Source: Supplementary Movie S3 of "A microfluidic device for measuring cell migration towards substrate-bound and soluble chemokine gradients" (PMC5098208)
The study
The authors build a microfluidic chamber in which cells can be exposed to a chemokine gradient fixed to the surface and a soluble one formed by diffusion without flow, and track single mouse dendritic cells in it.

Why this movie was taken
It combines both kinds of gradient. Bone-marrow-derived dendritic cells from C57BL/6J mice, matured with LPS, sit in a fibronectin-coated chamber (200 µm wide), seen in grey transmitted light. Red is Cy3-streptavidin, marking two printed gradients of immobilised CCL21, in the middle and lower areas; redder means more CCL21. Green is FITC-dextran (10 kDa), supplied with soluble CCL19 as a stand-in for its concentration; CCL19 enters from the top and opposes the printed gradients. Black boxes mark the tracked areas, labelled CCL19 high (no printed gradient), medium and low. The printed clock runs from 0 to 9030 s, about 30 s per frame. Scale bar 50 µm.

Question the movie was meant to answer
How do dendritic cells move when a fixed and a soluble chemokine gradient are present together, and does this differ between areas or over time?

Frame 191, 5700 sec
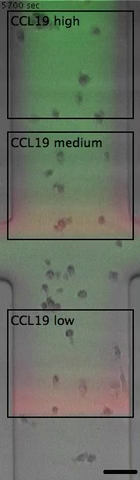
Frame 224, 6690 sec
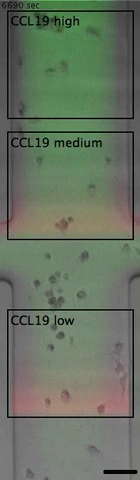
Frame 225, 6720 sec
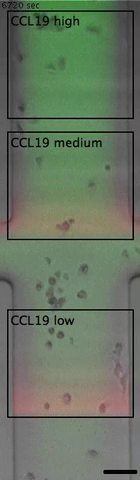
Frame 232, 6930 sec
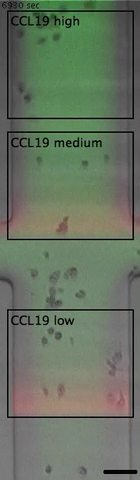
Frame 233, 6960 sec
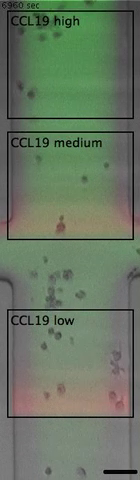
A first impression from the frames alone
Gap cells, with no printed CCL21 under them, largely fail to climb the soluble gradient. FITC-dextran is visible in the gap from about 5200-5700 s. No printed ramp opposes CCL19 there, and the dense CCL21 end of the medium area lies on the inlet side, so any pull from it would act the same way. Yet most of the crowd only reshuffles for about 55 min, while high-area cells climb at roughly 6-12 µm/min. Only a few gap cells leave toward the inlet. The gap is therefore an internal control: weak responses further from the inlet need not come from opposing CCL21. Inference: the gradient may be too shallow at the side-channel junction, where dextran drops clearly between the medium area and the gap; contact may hold the cells; or the crowd may take up CCL19 through CCR7 and erase its own gradient, which dextran would not report. CCR7-dependent uptake of CCL19 by dendritic cells is known from other work.

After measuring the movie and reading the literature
Mid-channel crowd stays put when attractant arrives
Immune cells crowded where the channel meets its side arms mostly stay in place when an attractant arrives, but most of the still bodies were already still beforehand, and the crossing in a second movie with no printed attractant is similarly still, so an opposing printed signal is not needed to explain it.

The question was whether dendritic cells in the gap between two printed CCL21 fields, where nothing printed opposes CCL19, fail to climb the soluble gradient, and whether the gap is then an internal control.

First, what could not be tested. The movie has no viability or contact marker and no labelled CCL19, so why gap bodies are still, and whether the crowd consumes CCL19, stay open. A level-matched comparison inside this movie has too few cells (3 against 6, p=0.12).

The contrast itself is real in this one chamber. In frames 191-302, 96% of high-area segments are mobile and 11 mobile cells point almost straight at the inlet (cosine 0.94). In the gap 14% of 90 segments are mobile and 5 of 8 mobile cells go upstream (cosine 0.17; difference p=0.0004). By eye about five cells leave upward and one returns. Gap cells are not blind: with a stricter cut, 4 of 5 fast walkers head upstream.

As a control the gap is flawed. It was already mostly still before dye arrived: 24-27% mobile, against 54-58% in the high area. Of 90 late segments, 60 lie on five fixed spots; the rest are 43% mobile, as before (38-45%). 'Fail to climb' largely means 'were not walking'.

Stillness is not the whole story. Cells in the low area of Movie S2 are 46% mobile, meet no CCL21, and still orient weakly (17 cells, cosine 0.17). Later and lower exposure is the likely second cause.

A shallow gradient is less likely: late gap slope is near that of the high area, and the paper's calibrated profile is nearly straight, though slope was lower in frames 191-215. Side arms show no sideways bias in S2.

Movie S2, with CCL19 alone, is the better control. Its junction is 21% mobile at the start and 22% late, with 8 of 14 mobile cells upstream, and trails the high area (p=0.0014). At similar dye level it also trails (p=0.023), but not at other cut-offs (0.37, 0.51), so I make no claim of a junction-specific effect.

The wider point is already in the paper: Fig. 4e shows directionality falling with distance in CCL19 alone, and the text calls the low zone undirected. The S3 gap lies outside the tracked boxes and Fig. 5. The closest other paper opened, PMC9395945, finds weak directedness outside the steep part of a CCL19 gradient. What is left as new is small: a crowd at the crossing that is still before and after CCL19, in two movies.

Verdict: a real, ordinary observation; the control reading is partly supported.

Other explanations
1) Gradient too shallow at the junction: about 10%. Against: late gap slope near the high-area slope; Fig. S5d shows a nearly straight profile through mid-chamber; S2 junction slope 7.7-9.6 in frames 210-350, high area 5.7-8.1. For: gap slope low (4.7) in frames 191-215; display values only.
2) Later arrival, lower level or response lag alone: about 15%. For: dye arrives about 80 frames after the high area; fast walkers lean upstream (4 of 5 in S3, 7 of 8 in late S2 at the 12 µm cut). Against: it does not explain stillness before dye; no mobile gap segments in frames 285-302.
3) Crowd takes up CCL19 and flattens its own gradient: about 5%. Untestable with dextran; not needed for stillness that precedes CCL19.
4) Sideways pull by dye-filled side arms: under 5%. Cross-profile nearly flat (right edge 4-6 of 37 units higher in S3); no outward bias in S2 (cosine -0.01 late). Lateral bias was not tested in S3.
5) Too much chemokine: unlikely, the high area sees more and climbs.
6) Tracking loss in clumps: contributes; clump members are poorly resolved, but montages agree.

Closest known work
Nearest: PMC5098208 (source, opened). Same cells and chamber; directionality falls with distance in CCL19 alone. Left as new: only that the S3 gap crowd, and the S2 crossing, are largely still before and after CCL19.
PMC9395945 (opened, passages): bone-marrow dendritic cells in stable CCL19 gradients show weak directedness and short paths in the shallow low zone and plateau, like cells without gradient. Same: position-dependent response without CCL21. Differs: linked to slope; here late gap slope is near the high area's.
PMC9234131 (opened, passages): in collagen, labelled CCL19 forms a different profile from 10 kDa dextran. Same: dextran is only a stand-in. Differs: 3D collagen, not a cell crowd.
PMC8033042 (listing only, not opened): human dendritic cells chemotax to CCL19 under agarose.
A paper on CCR7 as sensor and sink was searched for and not found here; it remains a recalled lead.

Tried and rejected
Shallow gap gradient as main cause (late slopes, Fig. S5d). Stage drift: none in S3; about 8 px in S2, corrected. Spliced frames: none; the 8110 s stamp at frame 278 sits between 8250 s (276) and 8490 s (284), so probably a misread 8310 (inference). Side-arm pull. A junction-specific lag at matched dye in S2: dropped as not robust to the mobility cut-off. First detector run gave no output and was replaced.

